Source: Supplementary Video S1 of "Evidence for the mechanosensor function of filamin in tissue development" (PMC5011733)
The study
The authors alter the C-terminal mechanosensor region (MSR) of Cheerio in the fly's own gene, making it easier or harder to open or deleting it, and examine ring canals, the actin-rich rings through which nurse cell cytoplasm passes to the oocyte.

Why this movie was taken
It is the control in a set of four fluorescence recovery after photobleaching (FRAP) movies; the others show MSR mutants. It shows a single ring canal in a live, cultured egg chamber (stage 4 in the FRAP analysis) from a homozygous cher[WT-GFP] female. The only signal, in grey, is GFP-tagged Cheerio with a wild-type MSR. Single panel; each frame is a maximum intensity projection of a confocal z-stack (8 µm range, 0.23 µm steps). A small sector of the ring was point-bleached with a 405 nm laser after the first frame. Frames are 30 s apart; the printed clock runs from -30 s to 900 s. No scale bar is visible in the supplied frames.

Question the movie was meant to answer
Does Cheerio-GFP fluorescence change in the bleached sector over 15 min, and how does it compare with the rest of the ring?

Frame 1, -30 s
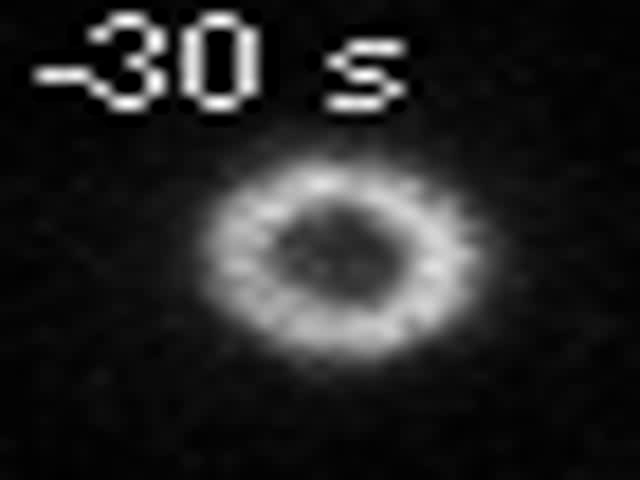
Cheerio is concentrated in the wall of an intact ring canal, the bridge that lets cytoplasm pass between sister germline cells. Such canals are known to form from arrested cleavage furrows, then gather an inner rim of actin filaments and widen as the egg chamber grows. Filamin dimers crosslink that actin and help anchor it to the membrane. Cheerio's MSR is thought to open under pulling force, exposing binding sites for partner proteins; here it is wild type, so this canal sets the normal baseline.

Before bleaching, Cheerio-GFP forms an unbroken ring with no dark sector. Modest brighter patches suggest slightly uneven packing of filamin, though noise and projection contribute. The lumen and surrounding cytoplasm are much dimmer, so most detectable Cheerio is held at the canal; the faint lumen signal could be soluble protein or blur from the wall. The oval outline probably reflects a tilted canal.

The laser will permanently darken GFP in a small sector, ideally leaving the protein in place. Any recovery must then come from fluorescent Cheerio arriving from the cytoplasm or from neighbouring parts of the ring, whereas a persistent gap would mean stable binding, too few fluorescent replacements, or both. This still frame cannot show whether the steady ring is static or constantly exchanging its filamin.

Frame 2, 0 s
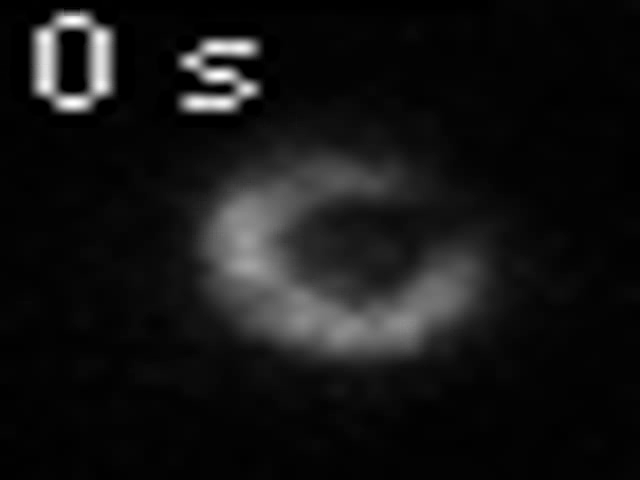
The laser has destroyed GFP fluorescence on the Cheerio in one sector of the ring, turning the closed ring into a C with a nearly black gap that has lost about nine tenths of its signal. The filamin there is most likely still in place but unseen. The remaining arc keeps its curvature and lumen, and its ends have not sprung apart or retracted, so nothing suggests the canal was cut or lost tension, although actin and membrane are unlabelled.

Cheerio-GFP also dims around the rest of the ring. The arm on one side of the gap loses about 60%, the arm on the other side nearly half, and the far wall about a quarter. Stray laser light probably bleached both arms, most heavily the flank on one side, while imaging or a focus shift may add to the overall loss. Rapid mixing of bleached filamin around the ring is less likely, because the gap remains deep. The lumen and the faint surrounding cytoplasm darken too, through less blur from the wall or bleached soluble Cheerio; in the second case the supply of fluorescent replacements has also shrunk. Any refilling must therefore be judged against this dimmer ring.

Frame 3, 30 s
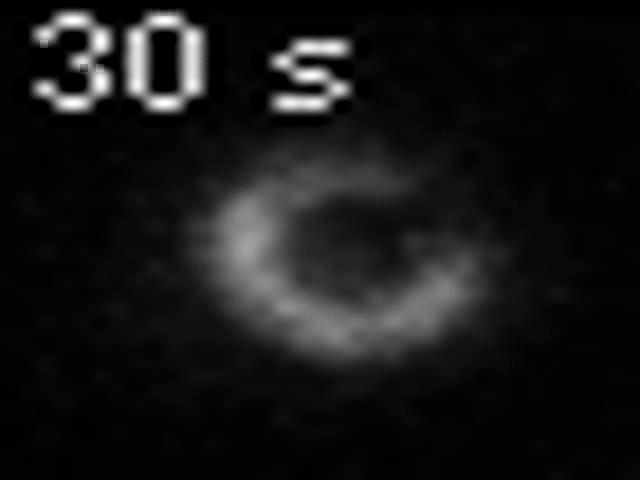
Cheerio is held firmly enough at the canal that the bleached sector has not clearly refilled after 30 s. The gap stays nearly black. A trace of haze at its inner edge, beside the brighter arm, could be the first fluorescent filamin arriving, but it is no stronger than noise or blur. Freely diffusing Cheerio would probably have spread into the gap within seconds, so most of the filamin there must be bound, and few bleached molecules have yet been swapped for fluorescent ones. Slow release from actin and membrane partners, or a scarce soluble pool, could each explain this.

The bleached flank also remains dimmer than the far side, and the arc's ends have not visibly advanced into the gap, so Cheerio is not quickly sliding or mixing along the ring. The small changes in patchiness around the arc are within frame-to-frame variation. Slower exchange, over minutes, is still possible.

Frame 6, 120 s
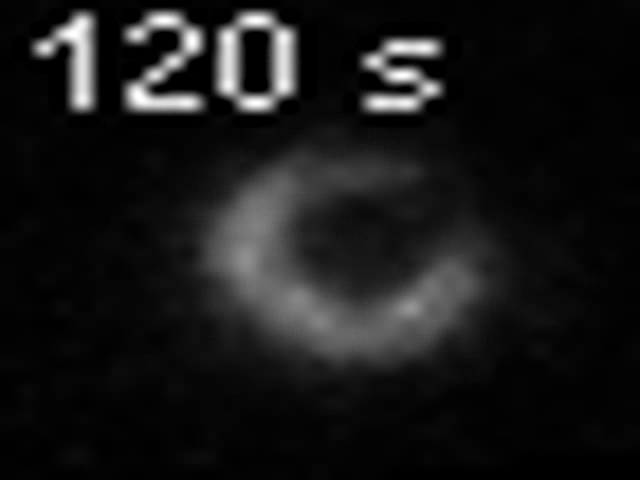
Cheerio still shows little exchange at the canal two minutes after the bleach. The bleached sector stays close to background, and the trace of haze noted at its inner edge at 30 s did not persist or grow, so it was probably noise. A faint glow beyond the brighter arm's end is no more than blur could give. Most filamin in the gap therefore seems to stay bound for longer than this interval, probably because each dimer grips actin at more than one point and may also be tied to membrane partners.

The partly bleached flank is still dimmer than the far side, which also argues against rapid mixing along the ring. The unbleached arc itself fades modestly, most likely from repeated z-stack imaging, although focus change or some Cheerio loss cannot be excluded. That fading could hide a small recovery, so the gap must be compared with the arc. The canal keeps its open lumen and overall shape.

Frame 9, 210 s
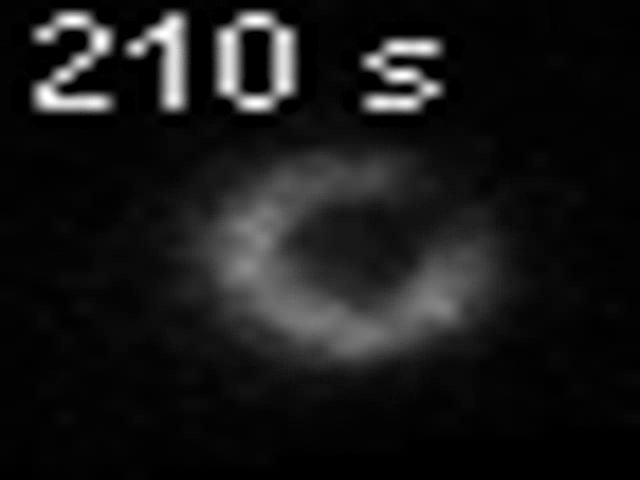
Cheerio in the fully bleached sector may be starting to be replaced, but only slightly, three and a half minutes after the bleach. The gap is still deep, at about a fifth or less of the far wall, compared with about an eighth just after bleaching. Single frames differ by almost as much as this gain, so it is suggestive only. The haze at the end of the brighter arm varies from frame to frame without steadily advancing, which gives no sign of filamin creeping in from that edge. Most filamin there therefore appears to stay bound on this timescale.

The partly bleached flank now looks thicker and slightly closer in brightness to the far side, which has hardly faded since 120 s. Slow exchange with soluble Cheerio, or short-range redistribution from the brighter wall, could narrow that difference. A slight tilt or focus change in the canal is at least as likely, because the flank's brightness also swings between frames. The lumen stays open, and the shifting patches along the wall do not show directed filamin movement.

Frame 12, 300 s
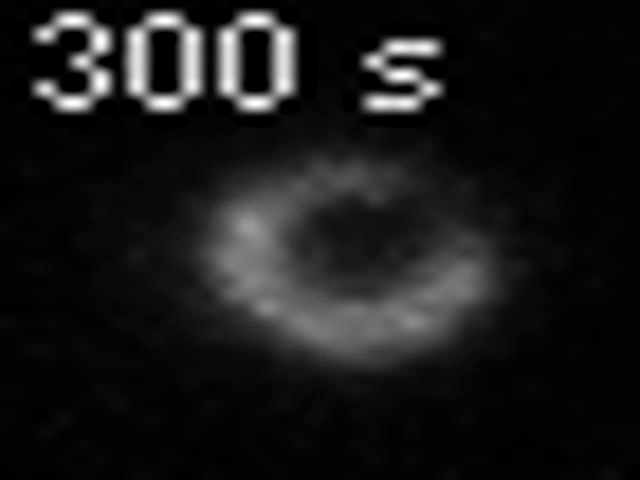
Cheerio is being replaced slowly in the bleached sector, which five minutes after the bleach is still far from refilled. A weak haze now traces part of the gap's outline, and the gap stands at about a fifth of the far wall, compared with about an eighth just after bleaching. The rise has been small but fairly consistent over recent frames, while the far wall has stayed nearly level, so fading of the arc does not explain it. A small amount of fluorescent filamin has probably arrived, although blur and noise may contribute to any single view.

The partly bleached arm beside the gap is again clearly dimmer than the far wall, while the opposite arm stays nearly as bright as the rest. The evening-out suggested at 210 s therefore did not last and was probably a change of tilt or focus. The ring's outline has become slightly flatter, which also fits a slight reorientation of the canal.

The bright patches shift without consistent direction, and the arc's ends do not advance into the gap. Most wild-type filamin thus appears to stay anchored for minutes, as expected of a stable crosslinker, although this does not show whether the underlying actin is equally static.

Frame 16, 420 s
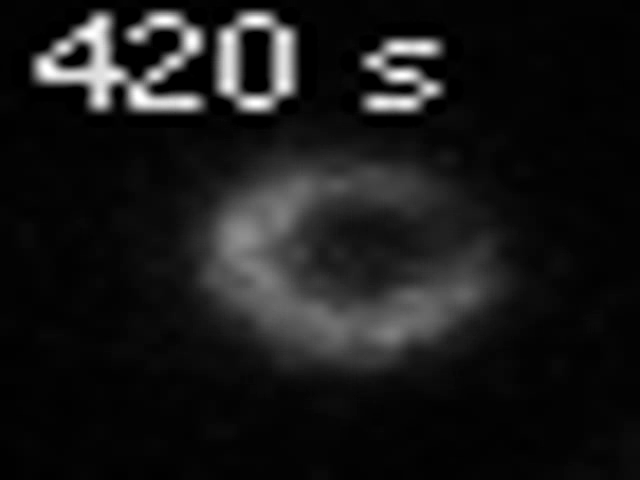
The whole canal has turned or tilted slightly since about 330 s, carrying its bleached pattern with it. The partly bleached arm reaches farther along the old gap while the opposite arm withdraws by a similar amount, and the border between the dim flank and the far wall shifts the same way, all by roughly 10–15° around the ring. Such a coordinated shift is best explained by movement of the canal as a unit, so the longer reach of the arm is not filamin spreading into the gap. A fixed window on the old gap would overstate recovery here.

Cheerio in the bleached sector is nevertheless slowly gaining fluorescent molecules. Followed as it turns, the gap has reached about a quarter of the far wall's brightness, twice its share just after bleaching, and is now about as bright as the lumen. Its absolute level has also risen, so fading of the arc is only part of the change. Most wild-type filamin there still seems to stay bound to the canal after seven minutes.

The canal keeps its open lumen and closed-ring geometry, which suggests that the bleached wall is still in place, although its actin is unseen.

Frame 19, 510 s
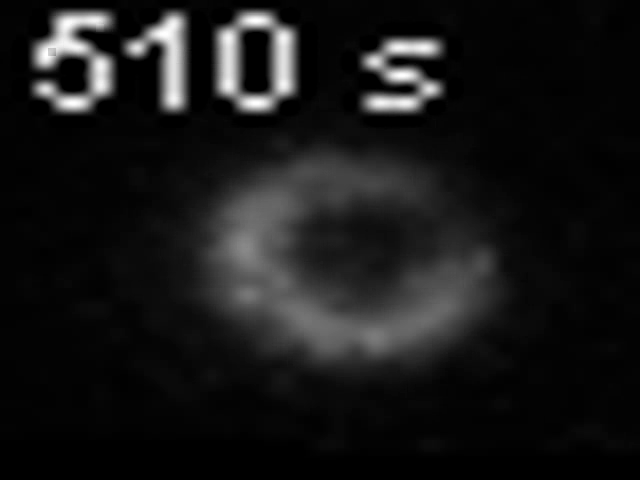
Cheerio at the canal is still exchanging slowly eight and a half minutes after the bleach. The gap still interrupts the ring, but a weak haze crosses it along the line of the wall, slightly brighter than the lumen and at just over a quarter of the far wall. This fits a small mobile fraction of filamin replacing bleached molecules. Blur from the two arms could add a little, yet the wall has hardly broadened, so blur is unlikely to account for all of it.

The canal has turned partway back since 420 s, so the partly bleached arm's reach has shortened and the opposite arm has moved back toward the gap. This supports reading the earlier shift as movement of the whole canal and gives no evidence that Cheerio spreads inward from either margin. A small bright spot has appeared at the tip of the opposite arm. It could be a local filamin cluster coming into better view, but a single appearance does not show new binding. The canal stays open with no lasting change in shape, so wild-type Cheerio's slow turnover is seen in a ring that appears structurally steady.

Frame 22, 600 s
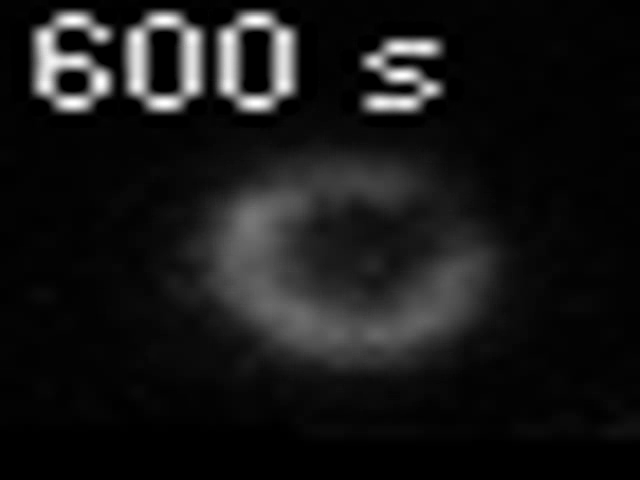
Cheerio in the bleached sector has probably exchanged in part ten minutes after the bleach, although most of it remains unreplaced. The gap keeps its place and much of its width. The haze across it dips to about lumen level in this view, but it was brighter 30 s earlier, and the gap remains at about a quarter to 0.3 of the far wall over the last few frames, roughly double its share just after bleaching. The gain seen at 510 s is therefore retained. If most filamin exchanged with a half-time of a few minutes and the soluble supply were ample, this sector should by now be mostly refilled. Most dimers therefore probably stay bound for longer than that, or find few fluorescent replacements. During ring canal growth, actin is thought to be added at the membrane and removed at the lumen side (PMC4372500), so filamin may hold on through several contacts while filaments are renewed; actin is unseen here.

The bright spot at the opposite arm's tip has gone, so it was not a lasting filamin cluster. The partly bleached arm remains dimmer than the far wall, which again argues against rapid mixing along the ring. The whole arc is slightly fainter, probably from repeated imaging, and the lumen stays open.

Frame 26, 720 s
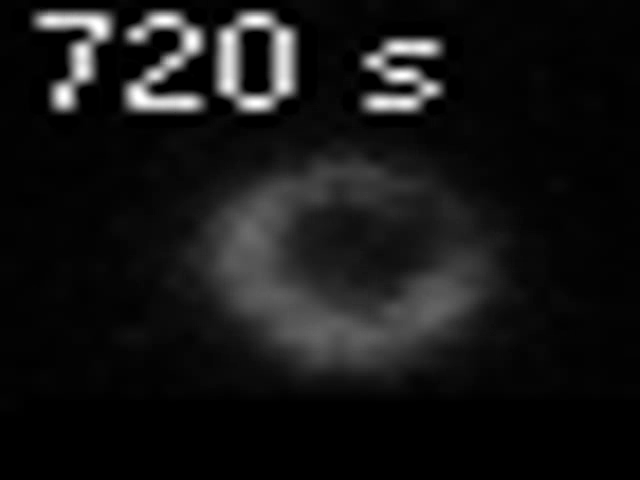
Cheerio continues to exchange slowly into the bleached sector, although most of the filamin there still appears to be unreplaced after twelve minutes. The weak band along the missing wall has strengthened slightly relative to the arc since 600 s and now nearly closes the ring's outline, slightly above lumen level. The gap stands at about 0.3 of the far wall. Its absolute brightness has changed little over this interval, while the arc has faded; replacement of bleached molecules probably offsets imaging loss there. The wall looks softer, and blur or a change in tilt could contribute to individual views.

The fluorescent Cheerio could be soluble protein binding sites vacated by bleached dimers, or filamin spreading locally from the arms; the band's spread across the gap, without a clear advancing edge, slightly favours the first. The partly bleached arm remains dimmer than the far wall, so mixing around the ring is still limited. The canal stays open.

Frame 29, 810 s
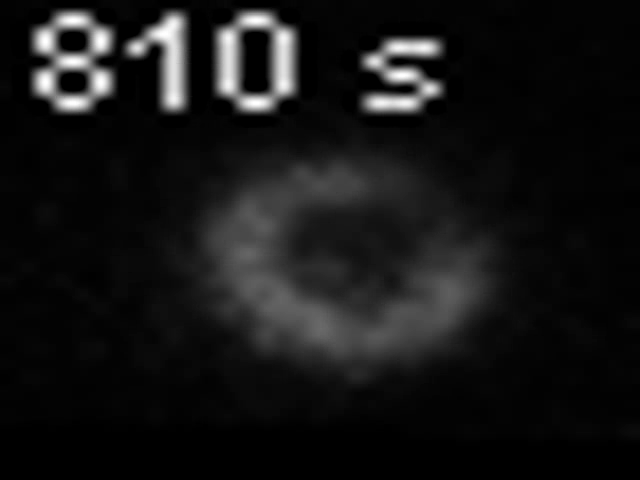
Cheerio in the bleached sector remains mostly unreplaced after thirteen and a half minutes, and any exchange there has not visibly gained pace. The weak band across the gap persisted for about another minute, nearly closing the outline, but in this view is patchier and close to lumen level beside the opposite arm. Over the last few frames the gap has stayed at about 0.3 of the far wall, so the earlier gain is held rather than growing. Slow exchange combined with continuing imaging loss would fit; rapid replacement of most of the filamin would not.

The partly bleached arm now carries a brighter patch and differs less from the far wall, which has itself dimmed. Slow binding of soluble Cheerio could contribute, but similar evening-out has reversed before, so a change in focus is as likely. The pattern is back close to its original angle, so the earlier turn of the canal was temporary. A faint patch in the lumen is probably noise or blur. The canal keeps its open ring form, consistent with a long-lived filamin scaffold.

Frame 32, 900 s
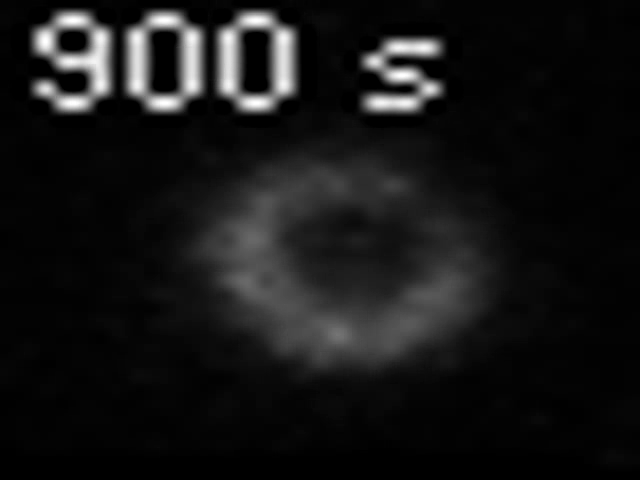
Cheerio ends the 15 min with most of the bleached filamin apparently still unreplaced, alongside a minority that has probably exchanged. A weak, patchy band now traces the missing wall and nearly closes the outline. The gap is about twice as bright as just after bleaching, even though the far wall has lost about a third of its signal. Its share of the far wall has risen from about an eighth to just over a third, which corresponds to roughly a quarter of the lost contrast. The wall has hardly broadened, so blur from the arms is not enough to explain this. The band still flickers and stays well below the intact wall, and part of the reduced contrast comes from the arc's own fading.

The small spot near the tip of the partly bleached arm is a single appearance, so it does not show filamin creeping along the ring. That arm also remains dimmer than the far wall, although it has faded proportionately less, as slow exchange would predict.

Wild-type Cheerio therefore behaves as a slowly exchanging crosslinker in a canal that keeps its open form. Whether opening or deleting the MSR changes this turnover needs the mutant movies and corrected intensity curves.

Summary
Ring canals keep passages open between sister germline cells, and Cheerio crosslinks the actin lining their walls. At -30 s, Cheerio-GFP formed a closed ring around a much dimmer lumen, so most detectable filamin was held at the canal. By 0 s the laser had darkened one sector by about nine tenths and dimmed both neighbouring arms, one more than the other, while the ring kept its shape. The gap stayed very dark through 120 s, which rules out rapid exchange of most of the filamin. It then brightened slowly, from about an eighth of the far wall at 0 s to a fifth at 300 s, a quarter by 420 s and just over a third at 900 s. Its absolute brightness roughly doubled, mostly by 420 s, and then levelled off while the rest of the ring kept fading, probably mainly from repeated imaging. Between 330 and 420 s the canal turned or tilted so that its bleached pattern shifted 10–15° around the ring, and then returned. The simplest reading is that bound Cheerio exchanges slowly: roughly a quarter recovers over 15 min, while most bleached molecules stay in place or find no fluorescent replacement. The lumen stayed open, with no lasting change in canal shape.

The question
Yes: Cheerio-GFP in the bleached sector recovers, but slowly and incompletely. The sector is dark at 0 s and little changed at 120 s; by 900 s it is about twice its initial post-bleach brightness, yet remains much dimmer than the rest of the ring. Meanwhile the far wall loses about a third of its signal, so the two converge from both sides. Blur is too small to explain the gain, and it remains when the canal's turn is followed. The recovered share depends on background and bleaching corrections, and the half-time cannot be fixed because the relative recovery has not clearly reached a plateau. In the companion movies, one canal each, the closed and deleted MSR sectors refilled well beyond this control, whereas the open MSR sector hardly gained. Several canals per genotype are needed to show what the MSR does.

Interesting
First, the partly bleached arm stayed dimmer than the far wall for the whole movie, and no bright edge advanced steadily into the gap; the one apparent advance was the canal turning. Filamin may therefore mix little along the ring and be replaced from the cytoplasm instead. I am moderately sure. Photoconverting a sector of tagged Cheerio would show whether it spreads along the wall or is simply lost.

Second, the lumen and cytoplasm were dim and darkened further at the bleach, so a scarce or bleached soluble pool, as well as tight binding, could limit recovery. I am unsure, because weak signal and blur hide soluble protein. Bleaching a whole canal, measuring the pool by fluorescence correlation spectroscopy and varying Cheerio levels could separate the two.

Third, the canal kept its form while its filamin turned over slowly. Ring canal growth is thought to involve actin assembly at the membrane and disassembly at the lumen side (PMC4372500), so filamin might outlast individual filaments. This is speculative because actin is unseen; two-colour FRAP of actin and Cheerio in the same canal would test it.

